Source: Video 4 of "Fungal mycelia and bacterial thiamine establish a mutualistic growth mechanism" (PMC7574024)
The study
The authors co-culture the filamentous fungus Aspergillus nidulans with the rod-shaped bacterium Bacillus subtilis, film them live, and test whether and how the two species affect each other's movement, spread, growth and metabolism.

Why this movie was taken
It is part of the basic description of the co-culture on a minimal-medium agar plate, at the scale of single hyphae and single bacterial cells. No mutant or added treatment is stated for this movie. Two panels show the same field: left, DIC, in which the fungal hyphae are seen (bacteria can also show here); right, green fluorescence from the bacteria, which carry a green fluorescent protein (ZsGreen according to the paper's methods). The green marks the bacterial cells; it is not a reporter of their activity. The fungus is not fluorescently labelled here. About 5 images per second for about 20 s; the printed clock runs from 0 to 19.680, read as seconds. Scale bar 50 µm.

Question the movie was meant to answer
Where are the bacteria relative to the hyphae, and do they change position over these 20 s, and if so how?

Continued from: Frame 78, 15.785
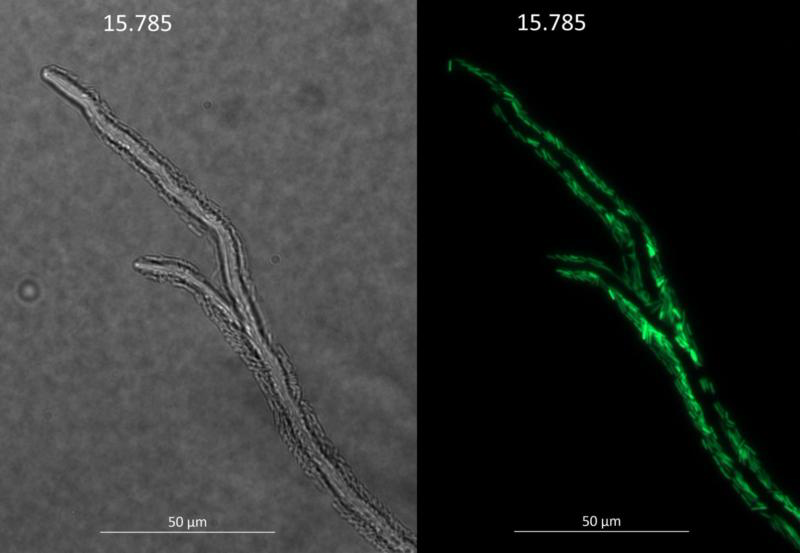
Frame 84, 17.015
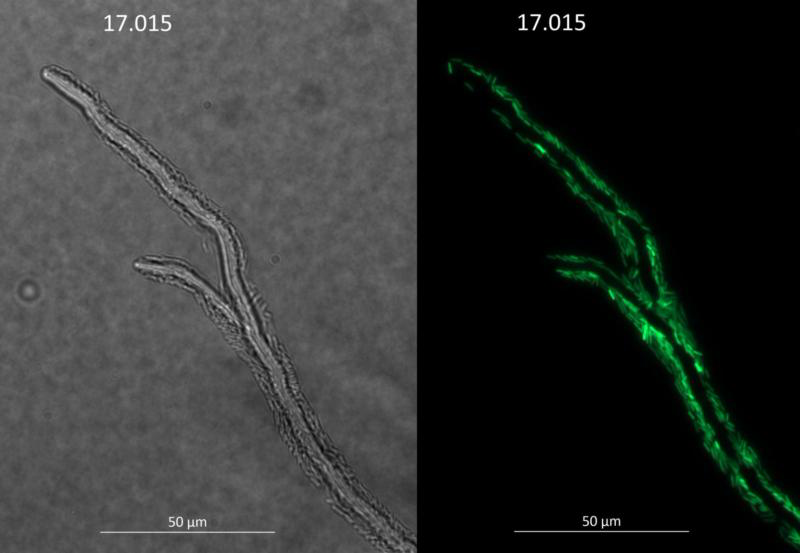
The bacteria open the narrow file at the fork into a broad outward fan. Rods tangle there, with some crosswise by about 16.0 s, briefly comb lengthwise, then splay from about 16.8 s. They end tilted side by side along the outer flank, visible in DIC too. Crowded swimmers probably keep one end near the wall and swing into the wider film, whose edge still holds them. The bright rod at the rear slips about 4 µm farther back at a fairly even pace of roughly 3 µm/s. That is slow for free swimming, so it may be pushed, carried by flow or dragging through the film. Beyond it, the broken trunk file becomes nearly continuous.

Near the leading tip, a rod leaves the front of the inner file and advances into the gap toward the apex. If it is one cell, it covers about 9 µm in 0.8 s, roughly 10 µm/s, against the backward movement there just before. Both directions are thus used on this flank. The steep bright rod at the fork and the apex rod hold, and the agar stays empty.

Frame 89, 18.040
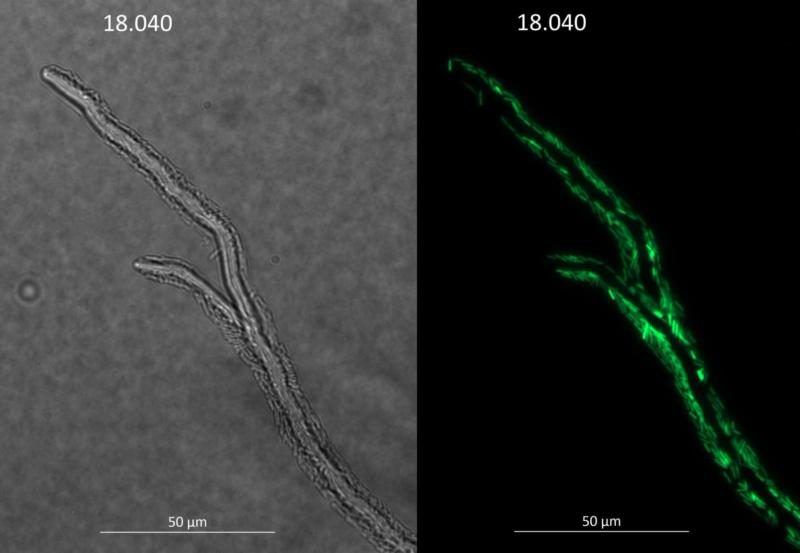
The bacteria fold the outward fan at the fork back against the wall, again showing side-by-side packing to be temporary. Rods tangle there, then comb into a narrow file by about 17.8 s, and several bright ones end tilted side by side nearer the hyphal base. ZsGreen signal again links crotch and outer flank, so crossing remains possible but untraced. The bright rod at the rear slips about 2 µm farther back, yet the file beyond it thins into a gap instead of compressing. Cells there probably swam backward; the slow rod lags behind them and does not push them.

At the leading tip, the rod that advanced reaches the apex by about 17.4 s, pauses some 0.4 s, then runs back about 4 µm in 0.2 s, close to 20 µm/s if it is one cell. A second leaves the inner file and covers roughly 7 µm tipward, mostly within 0.4 s, ending turned across the film where the two meet. Cells thus move in bursts here and reverse, with opposite traffic on one narrow flank. At the inner bend a rod juts out in DIC but stays at the wall. The steep bright rod at the fork holds, and the agar stays empty.

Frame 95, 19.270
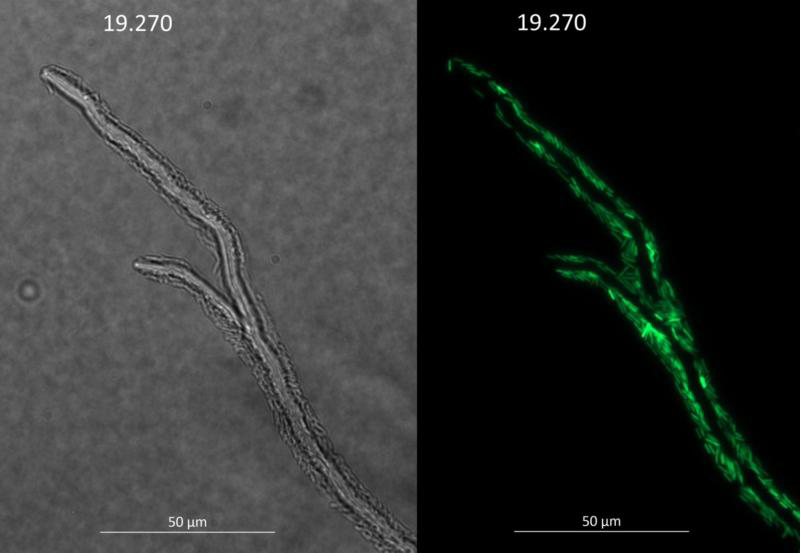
The bacteria break the side-by-side packing at the fork and spread into a looser jam. The tilted rods first bunch into a bright knot, then cross at many angles by about 18.5 s. By 19.3 s dimmer, mixed-angle rods extend several micrometres along the outer flank, again fitting swimmers slowed in a wider pocket of film. The bright rod behind them slips only about 2 µm farther back, while the gap beyond it fills with rods. Its slow drift through both thinning and filling suggests weak propulsion, flow or drag.

Across the crotch, rods fan into a sparse mesh, some crosswise between the two hyphae, so the liquid there probably joins both walls and could let cells pass between them. Near the leading tip, the two rods that met part again: one joins the file behind, while the other, if one cell, advances about 4 µm tipward in 0.4 s and is already turning back at the end.

After 19 s, the hypha shows no visible extension and the agar stays empty. The steep bright rod at the fork keeps its place but leans over, and other rods now fan out from it, so the original V-shaped pair no longer exists as such. The bacteria keep redistributing along the fungal surface, in both directions, without visibly leaving it.

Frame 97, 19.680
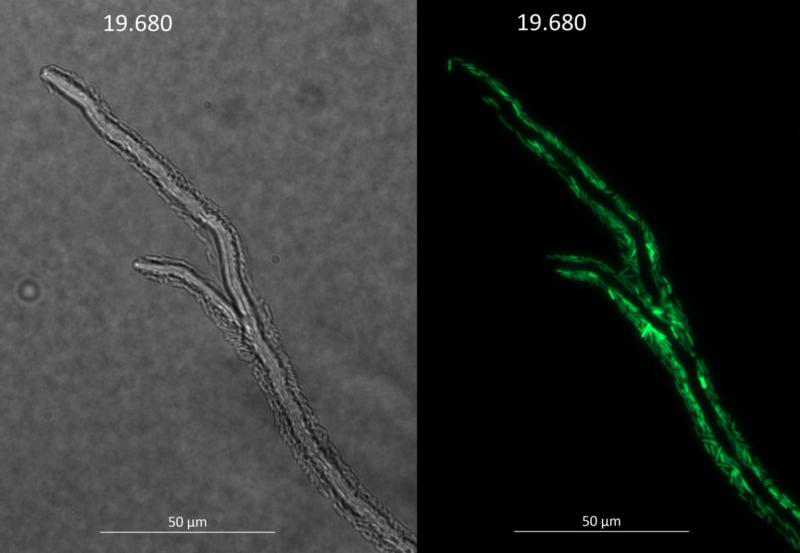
The bacteria end the recording still redistributing. At the fork, the mixed-angle jam narrows: its outer rods comb mostly lengthwise into a tapering file, while bright ZsGreen signal gathers at the hyphal base between crotch and outer flank. Some rods may be passing over the hypha, but none is traced across. The crotch mesh thins to a few crossed rods.

The bright rod behind the jam stops drifting, though its neighbours keep shifting, so its slow backward movement was intermittent. On the opposite trunk flank, rods close a gap of several micrometres within 0.2 s, then some fan obliquely, consistent with fast local swimming.

Near the leading tip, the lone inner rod continues about 4 µm back toward the file at roughly 10 µm/s, if it is one cell, showing again that traffic there runs both ways.

The leaning bright rod at the fork, the apex rod and the rod parked on the outer bend hold, the hypha does not visibly extend and the agar stays empty. Together, these observations best fit motile and stationary cells sharing a hypha-bound liquid film, although the film itself is inferred.

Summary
*B. subtilis* uses the surface of a nearly fixed *A. nidulans* hypha as a narrow track. At 0 s, ZsGreen-marked rods already line both flanks to the tips, while the open agar is empty. A thin liquid film along the wall probably lets them swim and, through surface tension, keeps them in; the film itself is not seen. Within a second the rods reshuffle, far too fast for growth. At the fork they jam and disperse repeatedly: packed at 1.6 s, cleared by 3.3 s, jammed again by 3.5 s, and so on to the end, with cells arriving from both the trunk and the tip side (7-8 s). On the inner flank near the leading tip, rods run tipward (1.2-1.8, 4.7, 6.6, 17.0, 17.8 s) and back (3.0-3.5, 13.5, 17.9, 19.7 s), at roughly 7-20 µm/s if each is one cell, and some reverse. In the angle between the hyphae, rods loop outward and fall back (8-9 s, 15.8 s). Most cells on the short branch, and many on the outer flank of the leading hypha, barely move. The hypha shows no visible extension in 19.7 s.

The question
The bacteria sit along the hyphal flanks, outside the unlabelled core, and many change position along them. Frames 0, 3.895, 9.225, 15.785 and 19.680 show the same confinement with different gaps and clusters, and empty agar throughout. The movie answers location and the presence of movement clearly. It answers how only partly: speed and confinement fit swimming in a liquid film, with traffic both ways and no clear net direction. The speeds overlap the 18.6 µm/s (liquid) and 31 µm/s (swarm) reported for *B. subtilis* (PMC7298715). Crowding prevents reliable tracking at the fork, and crossing over the hypha remains unproven. Flagella and liquid are not visible, so this movie alone cannot show flagellar dependence. The study's companion films help: sparse labelled bacteria run along a hypha both ways at about 25-30 µm/s among others that stay still, whereas Δhag cells, lacking flagellin, mostly sit still and are sometimes carried one way at about 1-1.6 µm/s. Flow could therefore explain slow drift here, but not the fast two-way runs. Twenty seconds cannot show whether bacteria follow the growing tip.

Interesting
1. The fork congests repeatedly. A wider liquid pocket, fed from two directions, may let rods turn and obstruct each other, so branching could control bacterial traffic. I am confident of the recurrence, less of the cause. Imaging many forks with a dye marking the liquid, and tracking sparsely labelled cells, would test it.

2. Mobile and stationary cells share the surface, and a cell can probably switch: one bright rod leaves the fork at about 1 s, covers some 10 µm in a second along the outer flank, stops at the bend and stays for the remaining 17 s. A "resident" on the trunk likewise begins to creep after seconds of rest. At the fork's opposite flank one bright rod holds its place throughout, while the pair it first formed does not last. Stationary cells could be attached, wedged or non-motile. In *A. niger*, lasting colonization needs the biofilm matrix but not motility (PMC7798453). I am moderately sure of the switch. Flagellin and matrix reporters, a matrix mutant and longer tracking would separate the causes.

3. The inner flank near the leading tip is often sparse, but its gap moves: rods run in from the file behind, gather at the apex and run back, within seconds. It looks like a corridor with few cells more than a forbidden zone, whereas the outer flank opposite stays filled. A thinner film, recent wall growth or local chemistry could explain the difference. I am unsure, with one tip seen. Comparing growing and arrested tips, under controlled humidity and with chemotaxis mutants, would help.

